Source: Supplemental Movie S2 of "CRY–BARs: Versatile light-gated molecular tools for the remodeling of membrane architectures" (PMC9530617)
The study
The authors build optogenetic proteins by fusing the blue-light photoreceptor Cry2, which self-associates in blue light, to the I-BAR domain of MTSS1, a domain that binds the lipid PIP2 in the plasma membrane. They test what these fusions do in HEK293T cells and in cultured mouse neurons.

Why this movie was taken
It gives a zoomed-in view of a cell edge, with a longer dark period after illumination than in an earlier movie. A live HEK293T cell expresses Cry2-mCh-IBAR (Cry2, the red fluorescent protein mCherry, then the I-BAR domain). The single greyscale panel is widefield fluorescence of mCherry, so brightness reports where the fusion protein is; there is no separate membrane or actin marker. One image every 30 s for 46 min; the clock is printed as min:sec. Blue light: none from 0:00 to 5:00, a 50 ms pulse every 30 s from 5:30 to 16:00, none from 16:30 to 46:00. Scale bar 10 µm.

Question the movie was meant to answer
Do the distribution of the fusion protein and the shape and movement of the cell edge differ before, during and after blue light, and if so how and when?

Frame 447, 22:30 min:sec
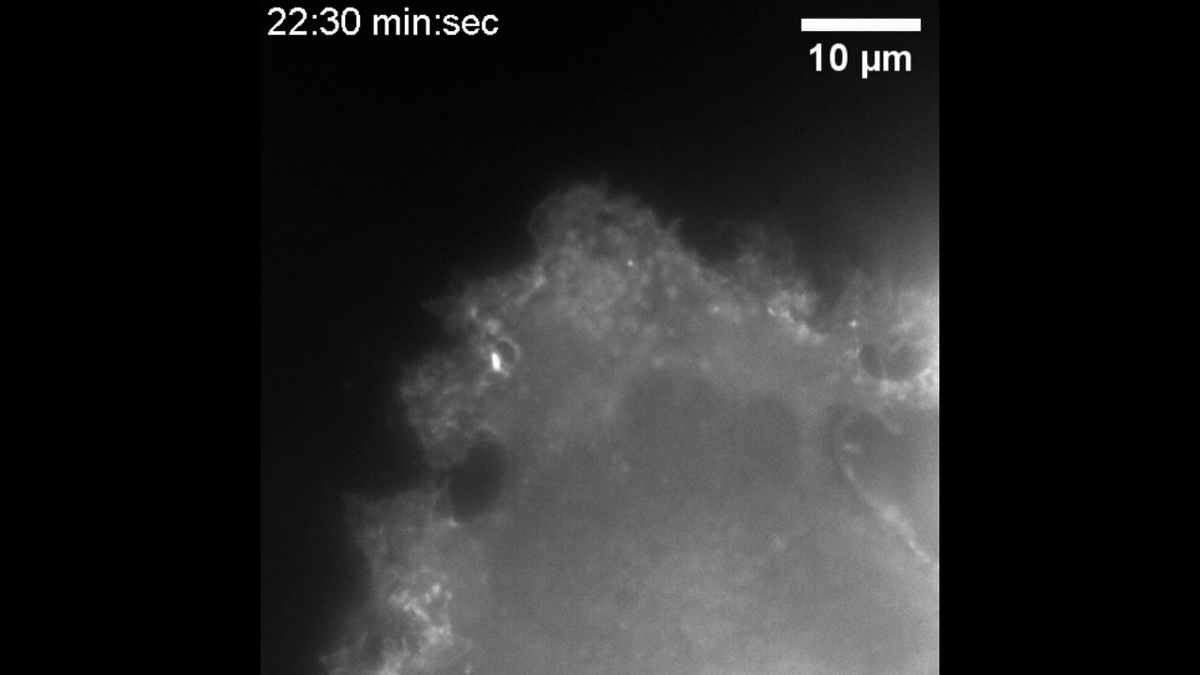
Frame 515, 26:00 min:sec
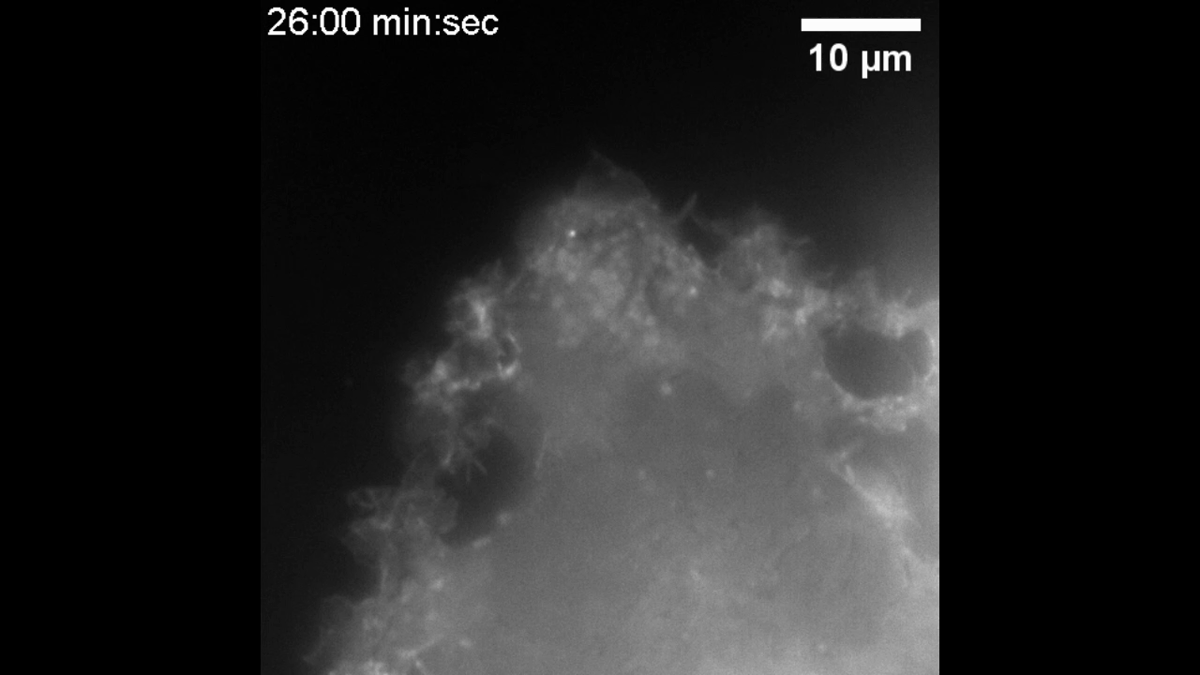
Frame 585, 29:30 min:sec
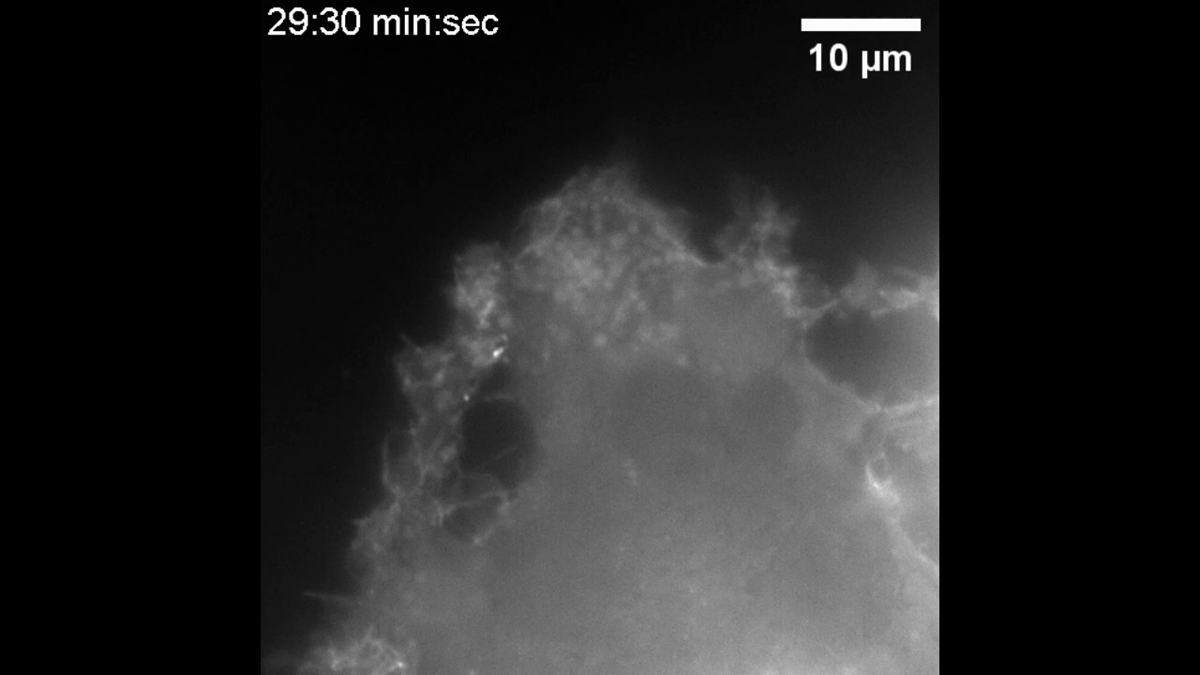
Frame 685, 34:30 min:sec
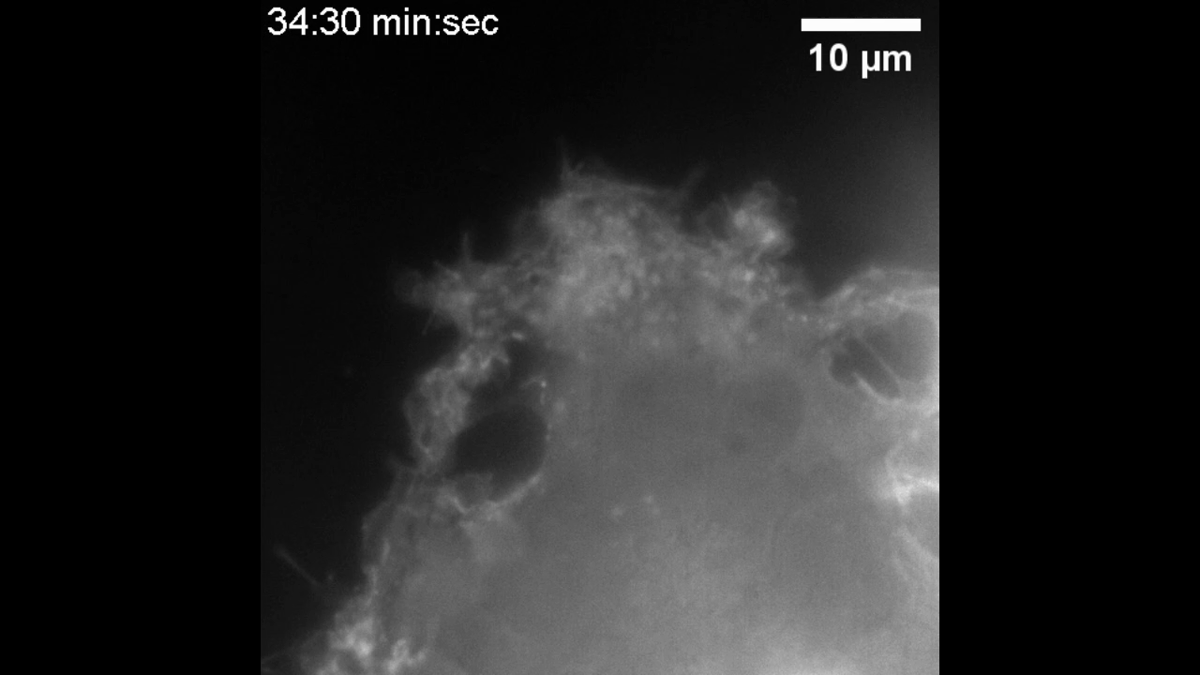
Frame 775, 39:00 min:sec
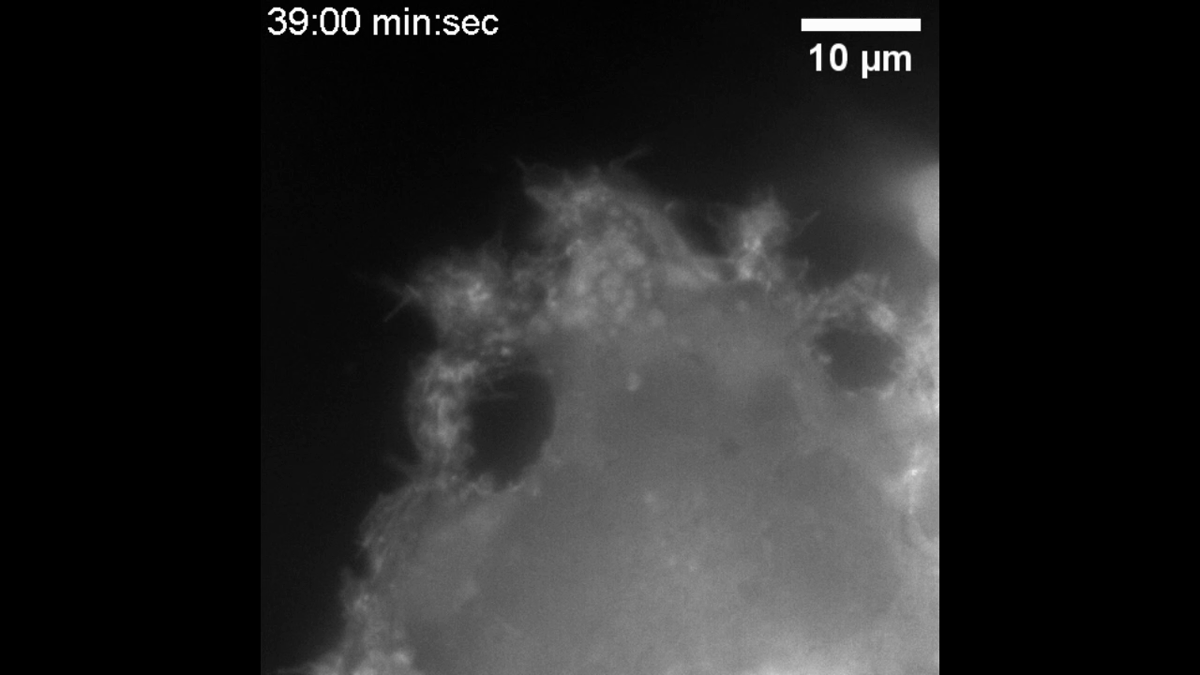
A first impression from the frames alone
Large, stationary dark compartments appear only after light and last more than 20 min. Frames: ruffles bridge the notch by about 20:30 and leave an oval space. A second space appears next to the neighbouring region by 22:30. Both grow to roughly 9–11 µm, stay at the margin, change shape repeatedly and are still present at 46:00. Known: macropinosomes usually move inward and shrink. Inference: these could be extracellular spaces framed by ruffles, stalled open cups, or swollen vacuoles. A stalled cup is interesting because MTSS1's I-BAR binds PIP2, a lipid whose loss normally accompanies cup closure, so residual fusion could delay closure. A smaller pocket was bridged at 2:00–3:00 before light, so enclosing space is not itself specific to light; size and lifetime are.

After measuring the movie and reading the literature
Gaps framed by ruffles as cell re-spreads
In one cell, after blue light stopped, two dark see-through spaces up to about 10 µm wide opened at the edge and lasted over 20 minutes while shifting shape; they look more like gaps to the outside than bubbles inside, but this was not tested.

What cannot be decided comes first: with one widefield channel, one cell and no long dark-kept control, sealing, depth, PIP2 and dependence on light are untested.

What is seen: during blue light this cell pulls back its edge and leaves a bay on its left flank. After light ends it ruffles and re-spreads. At about 19-21 min a faint veil crosses the bay and a dark oval is framed; at 22-22.5 min a second dark space opens on the right, beside a bright neighbouring region. Both (2 of 2, in 1 cell) are still there at 46:00. The left one reaches an equivalent diameter of 9.9 µm (median 8.2) and shrinks to 6.3; the right one measures 6-7 µm as a lower bound. The left one moves 7.7 µm over 22 min while the texture drifts 0.7 µm, and ruffles fill it from about 43 min. A smaller bridged pocket existed before light. None of 5 other movies shows a clear case, though only S4 has a comparable recovery.

What they are is inferred. I favour gaps to the outside: about 80% for the left, 60% for the right. The left begins as an open bay, is as dark as that bay was, and at 21-22 min has almost no barrier to the outside; filopodia and ruffle sheets lie across it and later fill it. Two measurements go against a simple enclosed bay. Only 12% of its 30-min outline and 2% of its 40-min outline was clearly outside at 16 min, so it spread into former cell territory. And the barrier rises to 70-80% by 42 min, so it becomes well enclosed in projection. The right space never showed an open bay at its site and opened within bright area. Retreat of the edge behind the bridge, or parting of neighbours, is the simplest account, but holes through thin cytoplasm are not excluded. Such tunnels, resealed by MIM/MTSS1-dependent lamellipodia, are known in endothelial cells. The stalled-cup idea has no direct support here; stalled cups are known under optogenetic Rac1 in macrophages.

The source paper shows this cell in Fig. 4A and outlines the left gap as a closed contour, without describing it in the text I searched; recovery is reported as cell area.

Verdict: a real feature of one cell, over-described as stationary and light-specific, visible in the paper's own figure, with a probably ordinary cause. Confocal stacks with a membrane dye and external dextran would settle it.

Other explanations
Notch (1 space): 
(a) Hole opening through thin cell body, then invaded by ruffles, 10%. For: most of the late outline lies on former cell area. Against: it starts in an open bay and stays near that margin. 
(b) Stalled macropinocytic cup or giant macropinosome held by leftover I-BAR on PIP2 (first reader's idea), 6%. For: ruffles frame it and enclosure strengthens with time. Against: about 77% signal loss, comparable to open medium near the edge; ruffles grow across it. PIP2 and sealing unmeasured. 
(c) Swollen cytoplasmic vacuole, 3%. Against: origin in an open bay, darkness, filopodia across it. 
(d) Nucleus, focus or bleaching artefact, under 1%. Against: nuclear contrast is far smaller, the cytosol reference holds at 95-109, drift is under 1 µm.
Right (1 space): gap between neighbours or bridged bay 60%; hole in the cell 20%; vacuole or cup 20%. It opened within bright area, from about 132 to 79 between 22.5 and 24 min, which fits the last two as well as a parting cell boundary.

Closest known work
Nearest: PMC9530617 (source, opened): same cell, notch gap outlined in Fig. 4A. Left as new here: only its time course, size, displacement and gradual enclosure, in one cell.
PMC5490010 (opened, passages): transcellular tunnels in endothelial cells open to about 10 µm in radius and are resealed by MIM (MTSS1) I-BAR-dependent lamellipodia, with ezrin at the rim. Same: see-through gap, ruffles entering from the rim, same protein. Differs: proven holes through flat endothelial cells after RhoA inhibition or raised cAMP; full-length MIM; no light.
PMC8203412 (opened, passages): persistent PA-Rac1 light stalls macrophage macropinocytic cups; after switching off, some close and others become tubules. Differs: true cups, Rac1, RAW264 cells.
PMC10173786 (opened, passages): MTSS1 at lamellipodia-like protrusions of epithelial junctions; different setting.
PMC8042924 and PMC8355319 (abstract only, not opened): PA-Rac1 ruffles need continuous light; most macropinosomes form by ruffle collision.

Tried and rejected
- 'Both stationary': rejected for the notch by centroid against drift.
- Nuclear shadow: rejected by contrast.
- Gap as simply the enclosed original bay: rejected by mask overlap (12% at 30 min, 2% at 40 min).
- Gap as visibly open throughout: rejected, because the barrier rises to 70-80%.
- Repeat in S1A, S1B, S3, S4, S5: none clear by eye.
- Right segmentation after 44 min: leaks, not used.

